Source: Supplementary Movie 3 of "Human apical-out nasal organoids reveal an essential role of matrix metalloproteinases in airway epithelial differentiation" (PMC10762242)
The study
The authors grow progenitor cells from human nasal mucosa (from patients with chronic rhinosinusitis) as 3D organoids in a defined gel of collagen type I, alginate and hyaluronic acid, and ask how cells and surrounding matrix interact as the airway epithelium develops. Cultures get growth medium until day 10, then differentiation medium to day 24.

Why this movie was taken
It is part of the basic description of the culture, the last of three time-lapse movies covering successive stages; this one covers about day 18 to day 24. No inhibitor treatment is stated for it. It is a single-panel, transmitted-light, greyscale time-lapse from a live-cell imaging microscope, with no fluorescent marker. Scale bar 200 µm. The printed clock (days:hours:minutes:seconds) runs from about 0d 6h 40m to 5d 4h 2m 44s; its zero is not defined, and is probably the start of recording rather than of culture.

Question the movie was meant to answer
How do the shape, size, position and surroundings of the organoids change, if at all, during late differentiation?

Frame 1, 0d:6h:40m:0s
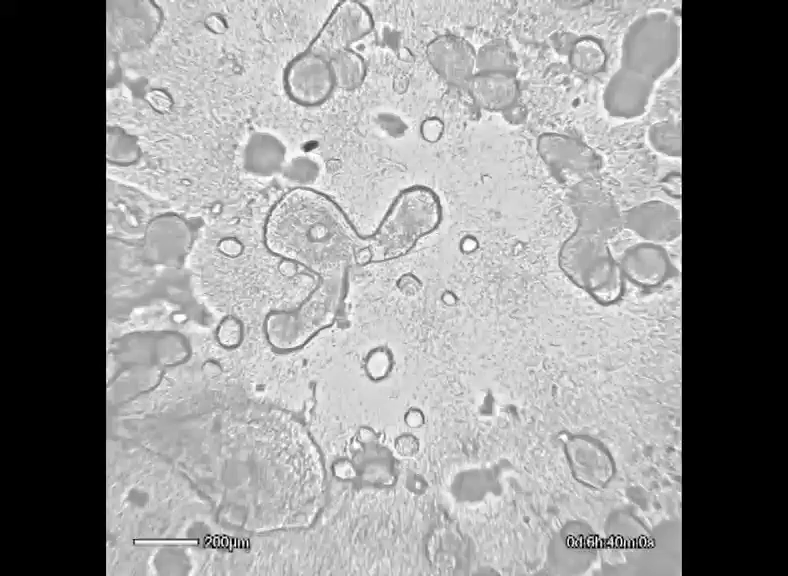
Human nasal basal progenitors have built closed epithelial organoids inside a gel of collagen I, alginate and hyaluronic acid, and by this stage they have had about eight days of differentiation medium. In airway organoids generally, basal cells divide and give rise to secretory and ciliated cells, while tight junctions and ion transport let the epithelium fill a lumen with fluid. The surrounding collagen is both an anchor and a load: cells can grip, pull, remodel or digest it, and its resistance helps set organoid shape. The recording asks whether shape, size, position and surroundings still change this late.

The population is already mature in size but very uneven. Small round cysts of roughly 50 to 100 µm lie among much larger structures, including a lobed organoid over 500 µm across whose arms join through narrow necks. Such a form could come from fusion of neighbours, from budding, or from uneven matrix resistance; one frame cannot decide. Several organoids touch in clusters, although overlap at different depths can mimic contact, and the blurred grey bodies are probably organoids out of focus. Smooth, sharply bounded walls suggest intact epithelia. Cell types and ciliary beating cannot be read here without markers or faster imaging.

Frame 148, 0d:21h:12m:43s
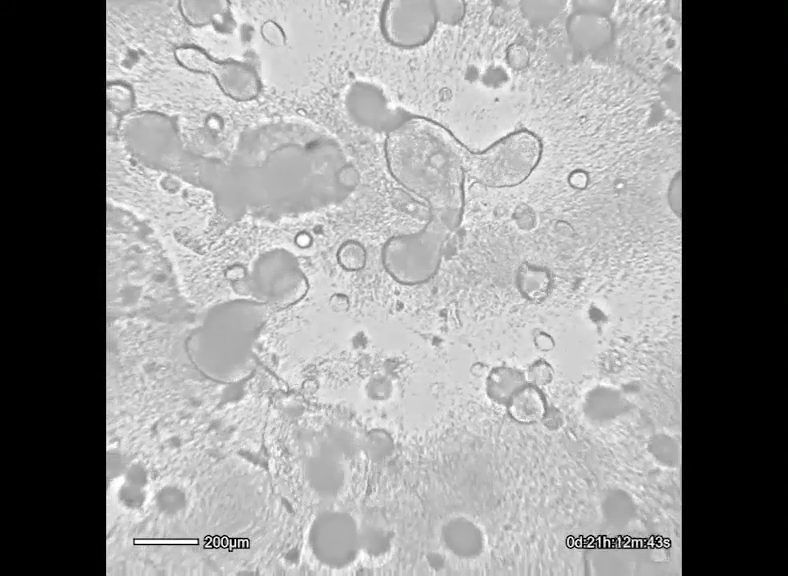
The organoids are moving as a mechanically linked community, and some are merging. Nearly all travel the same way: the lobed organoid moves about 410 µm in 14.5 hours, while a cyst beyond its lower arm goes about 540 µm. Fine specks in the matrix travel too, and the tracked field shrinks by about 4% in both directions. Stage drift would shift everything equally, so the gel must be deforming as well as moving, probably under cell traction, perhaps helped by digestion or detachment.

Local changes are superimposed on this transport. In a small cluster, the partition between two neighbouring cysts disappears by about 14 h, giving an L-shaped body that rounds into one cyst by 21 h. This fits epithelial fusion followed by rounding under cortical tension and lumen pressure, and makes fusion a plausible origin for lobed forms. The lobed organoid's side arm shortens and its neck widens, while a satellite pair closes on its main lobe; overlap in depth could still mimic that contact.

The surroundings change as well. A broad, pale, mottled body joined to a large grey organoid at the trailing side draws back, leaving taut strands from about 16 h and one thin strand by 21 h, as if matrix or an epithelial neck were being stretched between them.

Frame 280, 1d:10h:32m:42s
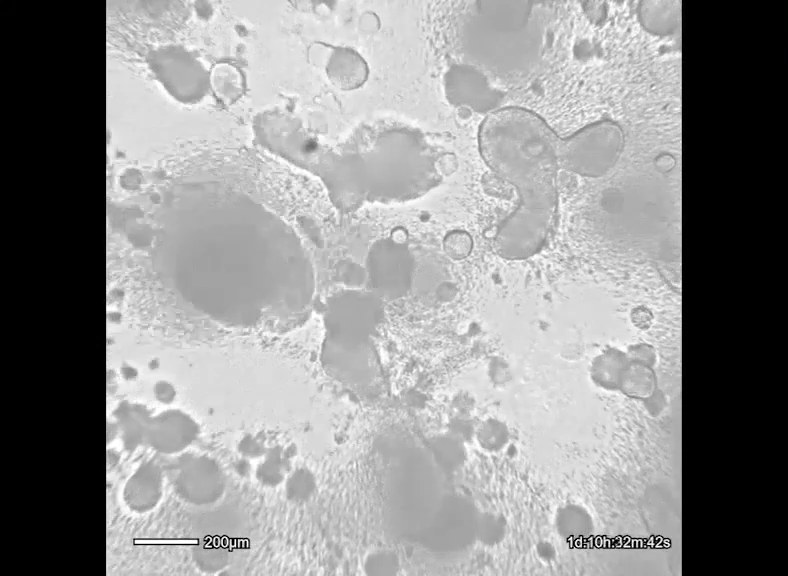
The organoids keep travelling together while the spaces between them close, so the gel appears to be contracting as well as sliding. Organoids at the trailing side advance roughly 400 µm in 13 hours but the lobed organoid only about 290 µm, so the waisted organoid behind it closes by about 100 µm. Across the field the shortening along the direction of travel is about 7%. A very large, out-of-focus body follows close behind. Streaks in the matrix beside the waisted organoid look like collagen drawn into line by traction, though elongated cells could look similar.

Two touching cysts near the trailing edge fuse. They still have a wall between them and a notch at 1d 1h; both are gone by about 1d 4h, and the single outline rounds to about 110 µm by 1d 8h, close to what pooling cysts of roughly 95 and 75 µm would give. A nearby dumbbell-shaped organoid also shortens, from about 300 to 230 µm, as its small lobe draws toward the larger one, although that lobe is fading from focus.

The lobed organoid is smoothing: its lower neck widens until bulb and stalk form one curved tube, as expected if wall tension and luminal pressure flatten constrictions. Proximity is not enough for fusion, however: the satellite pair remains outlined separately from the lobed organoid, so its earlier approach was not a merger.

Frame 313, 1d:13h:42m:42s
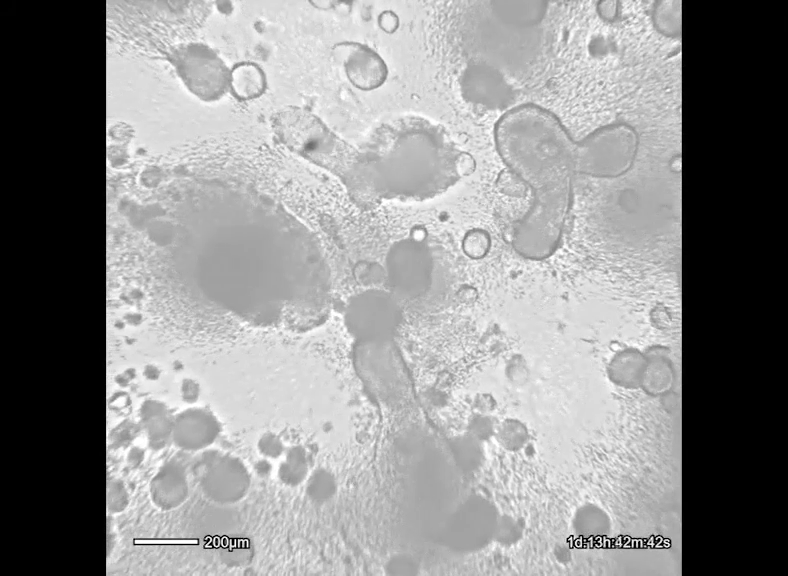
The organoids keep travelling as a linked population, but more slowly, while their shapes hold. The lobed organoid advances about 50 µm in just over three hours and those behind it about 65 to 75 µm. The slight closing of gaps therefore continues, consistent with ongoing gel contraction, and its arms keep their proportions, suggesting that smoothing has paused.

The waisted organoid now shows a rounded upper lobe and a tubular lower part. Its walls run on as lines toward the large blurred body below, probably an epithelial neck or a strand of taut matrix and cells. Many outlines sharpen together, so a focus shift may reveal this link rather than its formation. Near the leading cysts, a thin-walled loop draws closer against its neighbour, possibly an early merger, though one that focus could also mimic.

The dark spot over the irregular organoid's arm stays still as the arm passes, so it is not dead cells within it.

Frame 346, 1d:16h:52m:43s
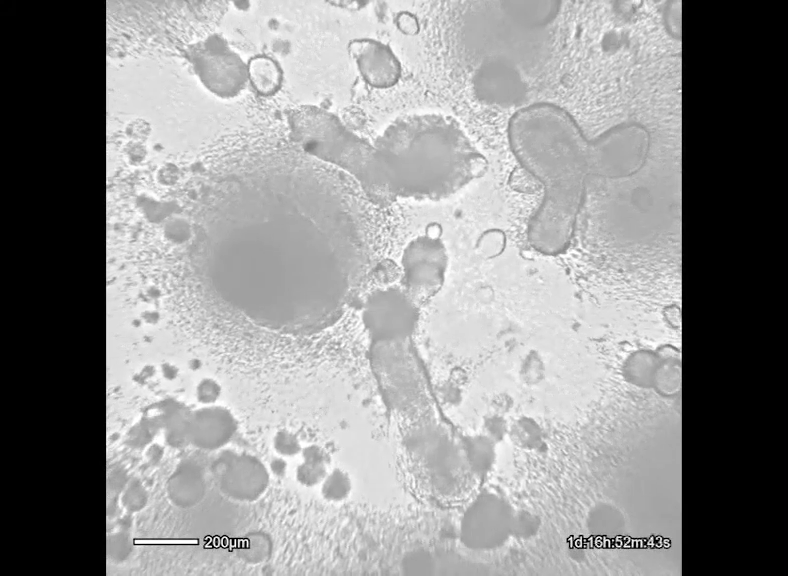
The organoids keep creeping as a linked population without obviously changing form. The lobed organoid advances about 40 µm in three hours, against about 55 µm for the waisted organoid and the cyst clusters behind it. The slight difference fits continued slow gel contraction, though it is close to the measurement error, and the lobed organoid's arms keep their proportions.

The waisted organoid now has a continuous thin contour that runs down from its tube and closes around the large body below. This favours one elongated epithelium with a neck over a loose strand of taut matrix, although a tight matrix pocket around a separate organoid could look similar. The contour appears within half an hour as focus shifts, so the link was revealed, not built; afterwards it holds steady.

The small cyst at the irregular organoid's tip now looks drawn into a point. Contact or early fusion is possible, but unproven. The loop beside its neighbour remains distinct, so the suspected merger has not been completed.

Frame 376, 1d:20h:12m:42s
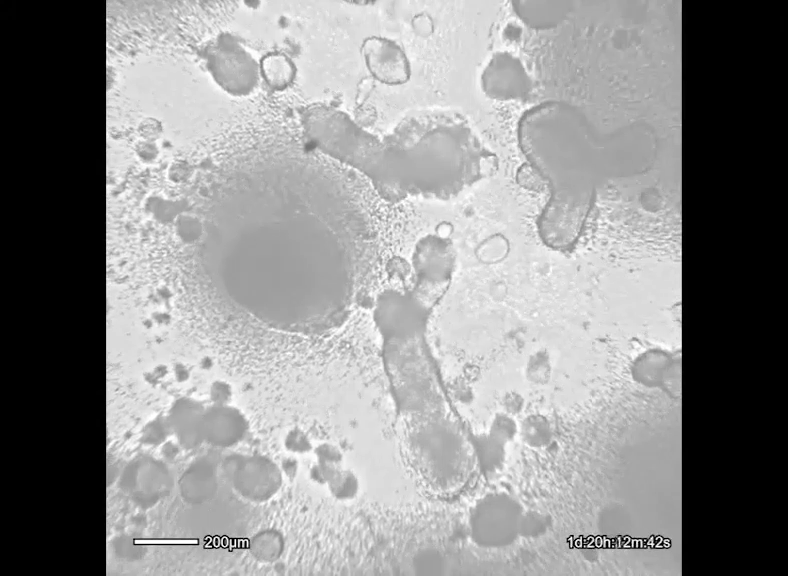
The organoids still drift together, and the spaces between them close only very slowly. The lobed organoid, the waisted organoid and the trailing clusters all advance about 30 to 40 µm in 3.3 hours. The field shortens by about 0.4% along the direction of travel, roughly half the hourly rate of the previous interval and close to the limit of measurement. Motion this even fits a gel sliding almost as a unit, perhaps with some stage drift, while its contraction weakens.

One exception is the small thin-walled cyst between the waisted and lobed organoids, which hardly advances while its trailing neighbour gains about 30 µm on it. It may sit at another depth or be weakly coupled to the moving gel. Its open arc becomes a complete ring as focus shifts, so it was probably already closed.

Established shapes hold: the lobed organoid keeps its arms and necks, and its darkening is a blurred shadow crossing it, not evidence of lumen filling. The irregular organoid's tip stays pointed, without resolved fusion.

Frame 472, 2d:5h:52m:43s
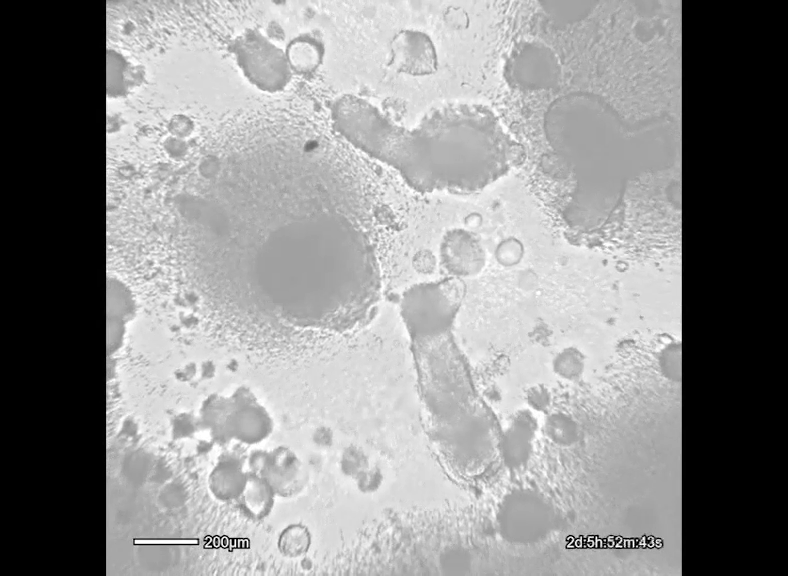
The organoids still ride the same slow, nearly uniform drift, most advancing about 80 to 100 µm in 9.7 hours, while local contacts rearrange. In the trailing cluster, a small round knob sinks gradually into its larger neighbours over about five hours, leaving a low bump. Compaction or early fusion under cortical tension would fit, although overlap in depth remains possible.

Other contacts loosen. The small round body near the long tubular organoid loses its thin-walled bridge and stands alone, while a shorter thin-walled cap remains on the tube. A weak neck may have retracted, or two overlapping cysts may have moved apart. The irregular organoid's pointed tip now looks like a separate small cyst, weakening the case for fusion there.

The thin-walled cyst ahead rounds up, consistent with fluid pressure evening its wall. The open-centred cyst in the trailing cluster probably came into focus, since it appears within 1.5 hours as nearby bodies blur.

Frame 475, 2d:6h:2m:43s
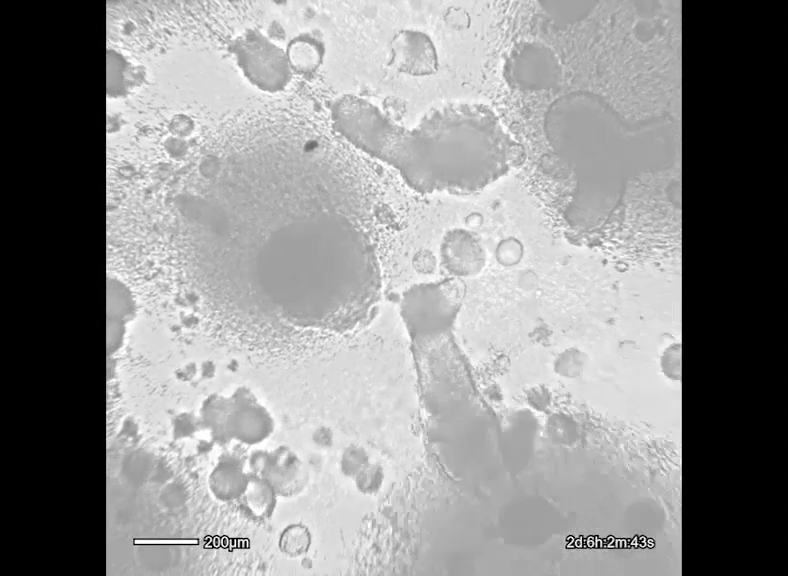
The organoids show no resolvable growth, movement or fusion over these ten minutes, as expected for epithelial remodelling and gel contraction that have been unfolding over hours. The cysts, the trailing clusters and the upper part of the long tubular organoid hold their places and outlines.

The far end of that tube and the elongated body beside it have not dissolved or merged. A broad blurred shade has spread over them while withdrawing from the area near the organoid at the field's edge. So fast a swap, with the underlying bodies still in place, points to something out of focus shifting above or below them, perhaps floating material or a large organoid, rather than lumen filling or cell death.

The streaky texture shifts with the edge of this shade, so some of it is probably optical. This weakens my earlier reading of streaks beside the waisted organoid as collagen aligned by traction.

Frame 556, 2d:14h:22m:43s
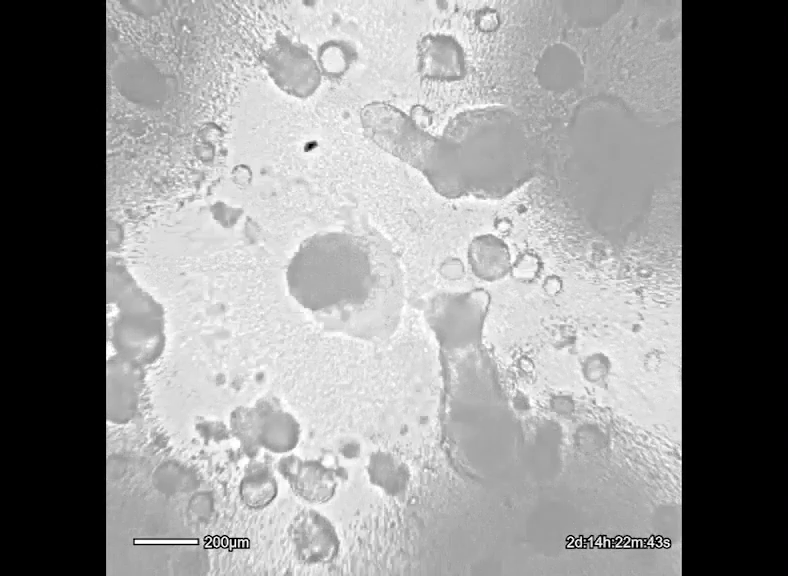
The organoids keep drifting together, but local contacts rearrange. Most advance about 80 to 90 µm in 8.3 hours, close to the previous pace, while the field shortens by about 1.4% along the direction of travel. In the trailing group, the open-centred cyst leaves its neighbours, reaches the round cyst ahead by about 10 h and overlaps it. The round cyst's wall can still be traced inside the joint outline at 13 h, and one mottled outline appears only as focus changes, so one body sliding over the other is at least as likely as fusion. A nearby doublet loses its notch gradually, which fits epithelial fusion and rounding under cortical tension, though stacking in depth remains possible and a shared lumen is unproven.

The thin-walled cyst ahead becomes teardrop-shaped as its neighbour closes in, probably from compression or fluid loss.

The large central organoid has not demonstrably shrunk: its dark core looks smaller abruptly, after 13 h, as focus changes across the field, while a pale envelope remains. All organoids also jump about 10 µm in that same step while the dark spot holds still. The spot does not travel with the tissue, but it may lie in the dish or in the light path, so it cannot separate a sliding gel from stage movement; only unequal speeds do that.

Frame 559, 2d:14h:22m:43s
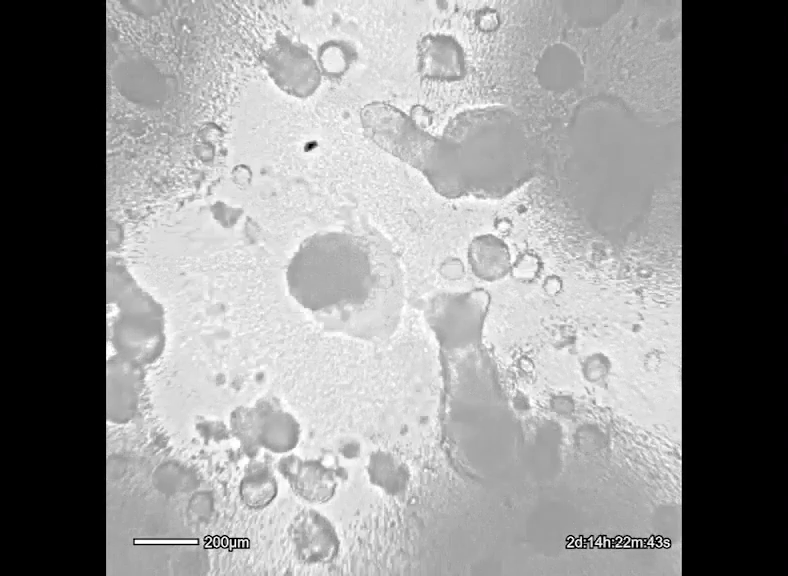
The organoids show no change here, but this cannot be read as a biological pause: both frames carry the same clock time, so the movie repeats or holds one moment and no culture time has passed. Every cyst, lobe and neck keeps its place and outline, and even the fine texture of the gel matches. The frames therefore neither support nor weaken the earlier readings of slow collective drift, local fusion and fluid-filled cysts rounding up.

What this moment does show is that contact has not made the population a single epithelium. The small cysts clustered beyond the narrow end of the long tubular organoid sit close together or touch, yet each keeps its own wall. Whether they later merge or stay separate needs frames in which time advances.

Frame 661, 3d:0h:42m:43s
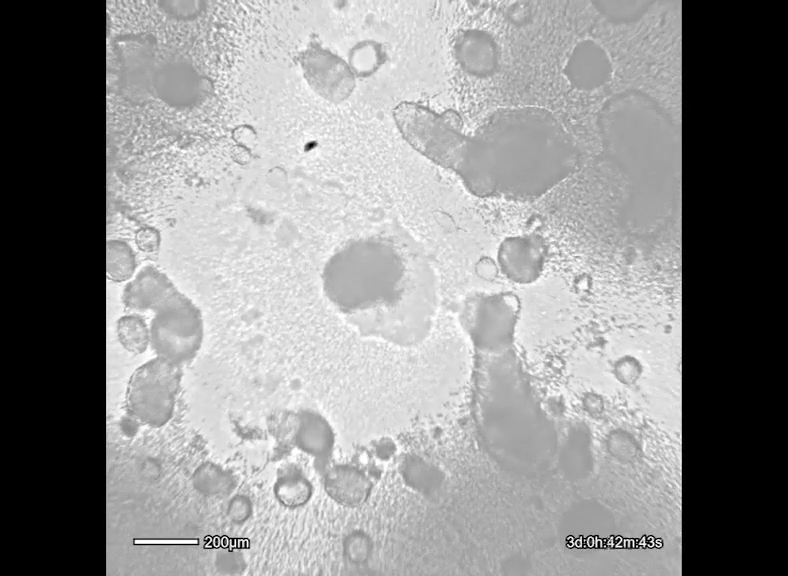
Two of the small cysts beyond the narrow end of the long tubular organoid now press together and overlap, without clear proof of fusion. The pale cyst indents its larger neighbour by about 17 h, leaving a notch. By 23 h that notch has filled, but a darker seam and a second notch remain between them, so one body sliding over the other explains the joint outline as well as fusion does. A third small cyst stays separate.

Overlap is clearly deceptive in the trailing group. The open-centred cyst and the round cyst it covered come apart again from about 19 h, and by 23 h a thick-walled ring stands alone as the other, blurred body moves away. They had passed each other at different depths rather than fused.

In the trailing cluster, a dark organoid meets the knob on a neighbouring cyst by about 21 h, and a curved neck then spans the gap. This may be an early epithelial bridge, which would make fusion a plausible route to necked, lobed forms.

A squarish organoid also becomes oval. Collective drift continues at roughly 10 µm per hour, with about 1.5% more shortening along it; the lobed chain at the trailing edge was carried into view, not newly formed.

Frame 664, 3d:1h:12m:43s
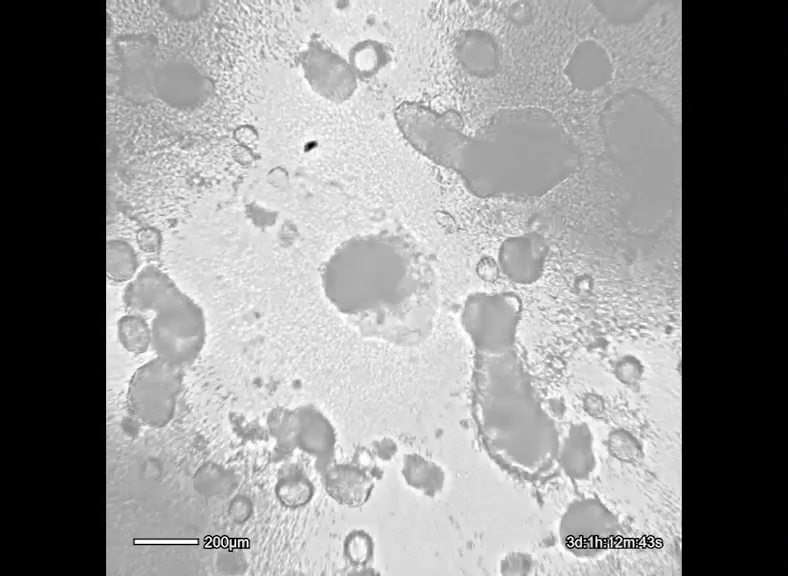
The organoids do not measurably grow, fuse or reshape in this half hour, and drift of about 5 µm matches the established pace. What changes is how much of the tubular organoid can be read. The blurred shade clears from its far end within ten minutes, and the uncovered structures then hold still, so they were revealed rather than built.

The organoid's rounded end is intact, with a bright, jagged gap between its dense core and an outer contour. That could be a narrow space beneath a gel sheath or a layered epithelial wall; short lines crossing the gap near the neck may be cell processes or collagen fibres. A thin strand also reaches a round organoid beyond it. If it is taut matrix or cells, it could carry traction between neighbours.

Streaky texture vanishes with the shade, further evidence that much of it was optical rather than aligned collagen. Clumps sharpen in the central organoid's pale envelope, possibly shed cells. The trailing cluster's curved neck persists, keeping an epithelial bridge plausible.

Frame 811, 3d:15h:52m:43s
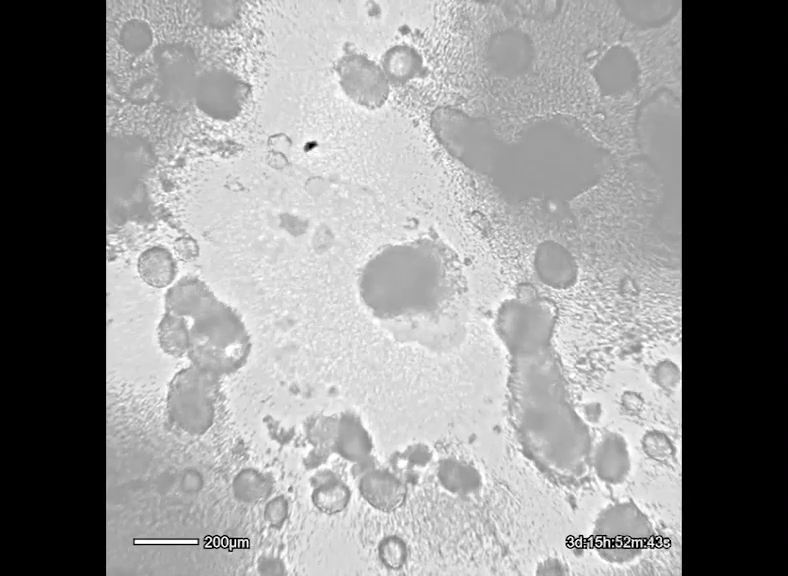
The organoids keep creeping as a linked population, most by about 110 µm in 14.7 hours (roughly 7 to 8 µm per hour, slightly slower than before), while contacts form and loosen. The third small cyst beyond the tubular organoid closes on its blunt end, meets it by about 8 to 10 h and settles against it. Its wall remains visible, so this is docking or overlap, not proven fusion.

The pale cyst separates from the oval neighbour it had overlapped. A blurred, bright-centred body of about 90 µm, close to the pale cyst's size, emerges from that place within the first few hours and moves steadily away, reaching the edge of the large irregular organoid by 16 h. Relative to the oval it travels about 120 µm across the general drift, so it is weakly tied to the gel, and the two had overlapped rather than fused.

In the trailing chain, the side cyst presses into the curved organoid's concave face, leaving a small bright gap; early fusion is possible. A faint bright crescent inside the curved organoid sharpens, then shrinks to a compact spot, either a changing cleft or a second body sliding in depth. Two angular bodies near the tube gradually round into ovals, probably through wall tension, though focus also softens edges. The trailing cluster's neck persists, still consistent with an epithelial bridge.

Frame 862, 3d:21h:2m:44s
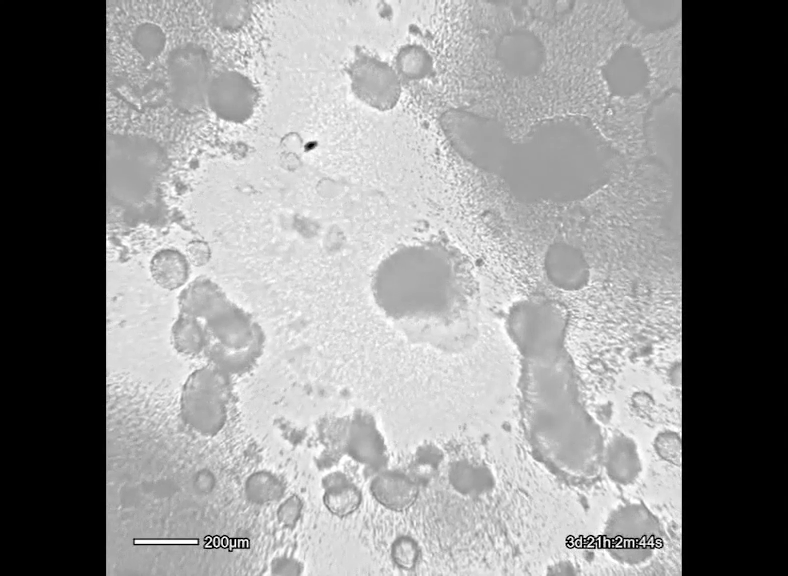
The curved organoid in the trailing chain looks rearranged inside while the population creeps on. A compact bright spot within its broad end spreads from about 18 h and by 21 h becomes a narrow crescent around a rounded, denser body. Because a similar crescent shrank to this spot earlier, the change is reversible. It could be a fluid-filled lumen or cleft reshaped as epithelium bulges into it, or a second organoid sliding above or below; no lumen can be proved without a stain. The side cyst keeps its wall and bright gap, so contact has not become resolved fusion.

The small cyst docked on the tubular organoid's blunt end fades from about 18 h until only a faint arc remains above a domed end at 21 h. Absorption is possible, but the arc and the blurring of faint structures nearby make loss of focus likelier.

Most organoids advance about 30 to 45 µm in five hours, the trailing ones slightly farther, and the field shortens by about 0.5% along the drift, as expected for weak residual gel contraction. The trailing cluster's neck still holds.

